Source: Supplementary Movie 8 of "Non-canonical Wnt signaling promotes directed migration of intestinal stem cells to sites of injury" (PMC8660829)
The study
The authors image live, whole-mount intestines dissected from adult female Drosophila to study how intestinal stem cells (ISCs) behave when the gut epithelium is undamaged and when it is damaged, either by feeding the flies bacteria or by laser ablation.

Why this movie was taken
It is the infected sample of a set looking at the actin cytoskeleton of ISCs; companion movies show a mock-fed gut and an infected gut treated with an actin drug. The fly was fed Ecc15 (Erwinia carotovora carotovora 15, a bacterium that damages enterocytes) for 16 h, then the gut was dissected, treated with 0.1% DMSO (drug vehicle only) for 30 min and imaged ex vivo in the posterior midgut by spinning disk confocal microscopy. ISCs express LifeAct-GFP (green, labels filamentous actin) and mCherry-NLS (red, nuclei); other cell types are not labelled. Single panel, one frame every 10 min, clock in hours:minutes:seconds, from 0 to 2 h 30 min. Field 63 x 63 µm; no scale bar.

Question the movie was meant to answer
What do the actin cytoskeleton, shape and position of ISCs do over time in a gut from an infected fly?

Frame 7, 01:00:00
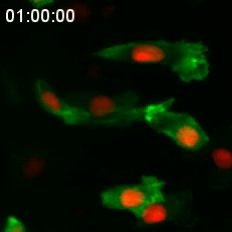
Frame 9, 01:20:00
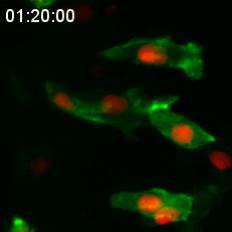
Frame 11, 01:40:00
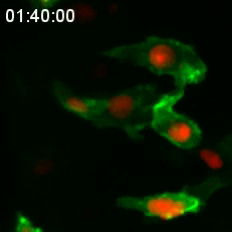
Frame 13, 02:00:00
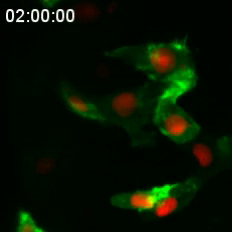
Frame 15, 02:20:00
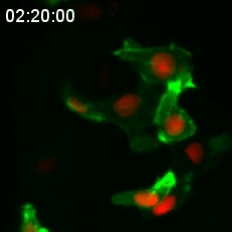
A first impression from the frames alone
The LifeAct-poor cell starts to follow only after the pointed ISC's rear lobe reaches it. Seen: this nucleus stays nearly fixed from about 0:20 to 1:10. At 1:10 the pointed ISC pushes an actin-rich lobe from its opposite end right up to the nucleus. The lobe withdraws from 1:20 to 1:40. From 1:20 the nucleus moves steadily toward the pointed ISC, by roughly 8-9 µm over 80 min by eye and against the drift of tissue on the other side of the field, elongating, bending and then rounding. Inference: the brief second-end protrusion may not be failed probing; it may form a tether or deliver a signal that recruits the neighbour. Alternatives are local tissue compaction or independent crawling (a faint sheet lies ahead of it at 1:50). This is one event, and the nucleus is close to or cropped by the field edge early on, which blurs the onset.

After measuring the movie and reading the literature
Neighbour cell moves after a touch, seen once
In a damaged fly gut, one faintly labelled cell at the image edge began to travel just after a stem cell briefly touched it (1 event), but it had already begun to change, a second cell's arm arrived at almost the same time, and three other travelling cells set off before any visible touch, so the cause is open.

One neighbour, one touch, one run: that is the whole sample. The tests that would show cause (lineage and membrane markers, cutting the lobe, a wider and faster movie, many touches) cannot be run on these files.

The sequence is seen. The pointed stem cell's rear lobe reaches the weakly labelled nucleus in one frame, 1:10, and withdraws. The nucleus hardly moves sideways from 0:10 to 1:10, then goes about 9 µm toward the stem cell by 2:30, stretching and rounding again. The border crops it until 1:20, but its inner edge gives the same onset. It outruns the stem cell by 5.3 µm in x, so uniform drift is not enough.

That the touch caused the run is untested, and several measurements weaken it. The neighbour's sheet spread and its nucleus stepped 1.6 µm before the touch. The two cells were probably already in contact in the first 40 min, then separated. They were still moving apart at 1:20. A faint arm from the lower pair reached the nucleus at 1:30, a competing contact, though only at the low threshold. In 3 of 3 other cells where run and new contact could be dated, movement came before visible contact: the top and mid cells here and the isolated cell in Movie 2, which moved 6.9 µm before its bridge and 2.8 µm after.

Some results go against my own reading that the neighbour moved by itself. The run begins right after the touch. The pointed stem cell also sped up, from about 0.4 to 1.4 and 1.1 µm per step, after the top cell joined it at 1:40. The mid cell's early run falls from 6.2 to 1.5 µm against one background nucleus, though it is 5.1 µm against a nearer one. The paper finds enteroblasts and enteroendocrine cells rarely migrate, so self-movement fits best if this is a stem cell with weak LifeAct, which cannot be checked. I put self-movement with some tissue shift at 50%; compaction alone, the lower arm and the lobe share nearly all the rest.

The paper prints this field in Supplementary Fig. 3A, marks only the top cell and stops at 1:40; I found no mention of following and none marked in Figs 1 and 4 or Supplementary Fig. 1. Contact-guided following is known in neural crest, and damage-induced enteroblast shape change and larger progenitor contacts are known in this gut. What remains is one unexplained coincidence in time.

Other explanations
1. Rear lobe as signal or tether, about 15%. For: 1 of 1 rear-lobe touches precedes a run; see also (b) above. Against: earlier remodelling; separation still growing at 1:20, when a retracting tether should close it; the cells were already joined at green level 27-16 in the first 40 min, so 1:10 is probably renewed contact, although blur could mimic this.
2. Traction or signal from the lower pair's faint arm, about 15%. For: at threshold 15 its gap to the nucleus falls 15.2, 10.9, 6.4, 4.2, 0.5 µm from 0:50 to 1:30, then stays about 2-3 µm. Against: arm and target's own sheet cannot be separated; at threshold 35 the gap never falls below 4.4 µm; the run had begun by 1:20.
3. Passive compaction alone, about 18%. For: a shared leftward jump at 1:40-1:50; step correlation with the pointed ISC 0.77 in x, 0.56 in y (partly the common first step); left-side nuclei move right. Against: 5.3 µm excess over the pointed ISC. There are no unlabelled nuclei on this side, so it cannot be fully tested.
4. Crop artefact, about 2%: the inner edge gives the same onset.

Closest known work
Nearest for the behaviour: PMC3367809 (opened, passages; neural crest chain model). Same: short-lived contacts, cells turning toward a contacted cell, retraction after contact, cited there from earlier imaging. Differs: vertebrate embryo and a model.
Nearest for the tissue: PMC8660829 (opened; source). Same: damage-induced, lamellipodium-led ISC migration in this field. Differs: no touch or following.
PMC6936859 (opened, passages): activated enteroblasts gain protrusions and migration-like shape after damage including Ecc15; no contact-triggered motion.
PMC5510897 (opened, passages): enlarged E-cadherin contacts between progenitors after Ecc15/DSS, tied to Notch and differentiation; no following in passages read.
PMC3877381, PMC4552721 (search openings only): contact inhibition of locomotion, the opposite outcome.
Left as new: one unexplained touch-then-move sequence in adult midgut.

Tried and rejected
Crop artefact: rejected by the inner edge. Whole-field phase correlation: dominated by moving cells, unused. 'topdim' track: locked on the clock overlay, discarded. Equal passive motion of right-side cells: rejected. Movie 7 as contact control: 2 cells, net 2.4 and 2.9 µm, no rear-lobe touch, uninformative. Automatic Movie 2 track of the dim upper-left cell jumped nuclei (10.6 µm), discarded. Movie 3 (EBs): little motion, but target identity unknown. The mid cell as clean proof of independent motion: weakened, since its early run depends on the reference nucleus. Contact by green-level connectivity: found the visible 1:10 touch (80 against 9-20 in frames on either side), but low levels can be blur.

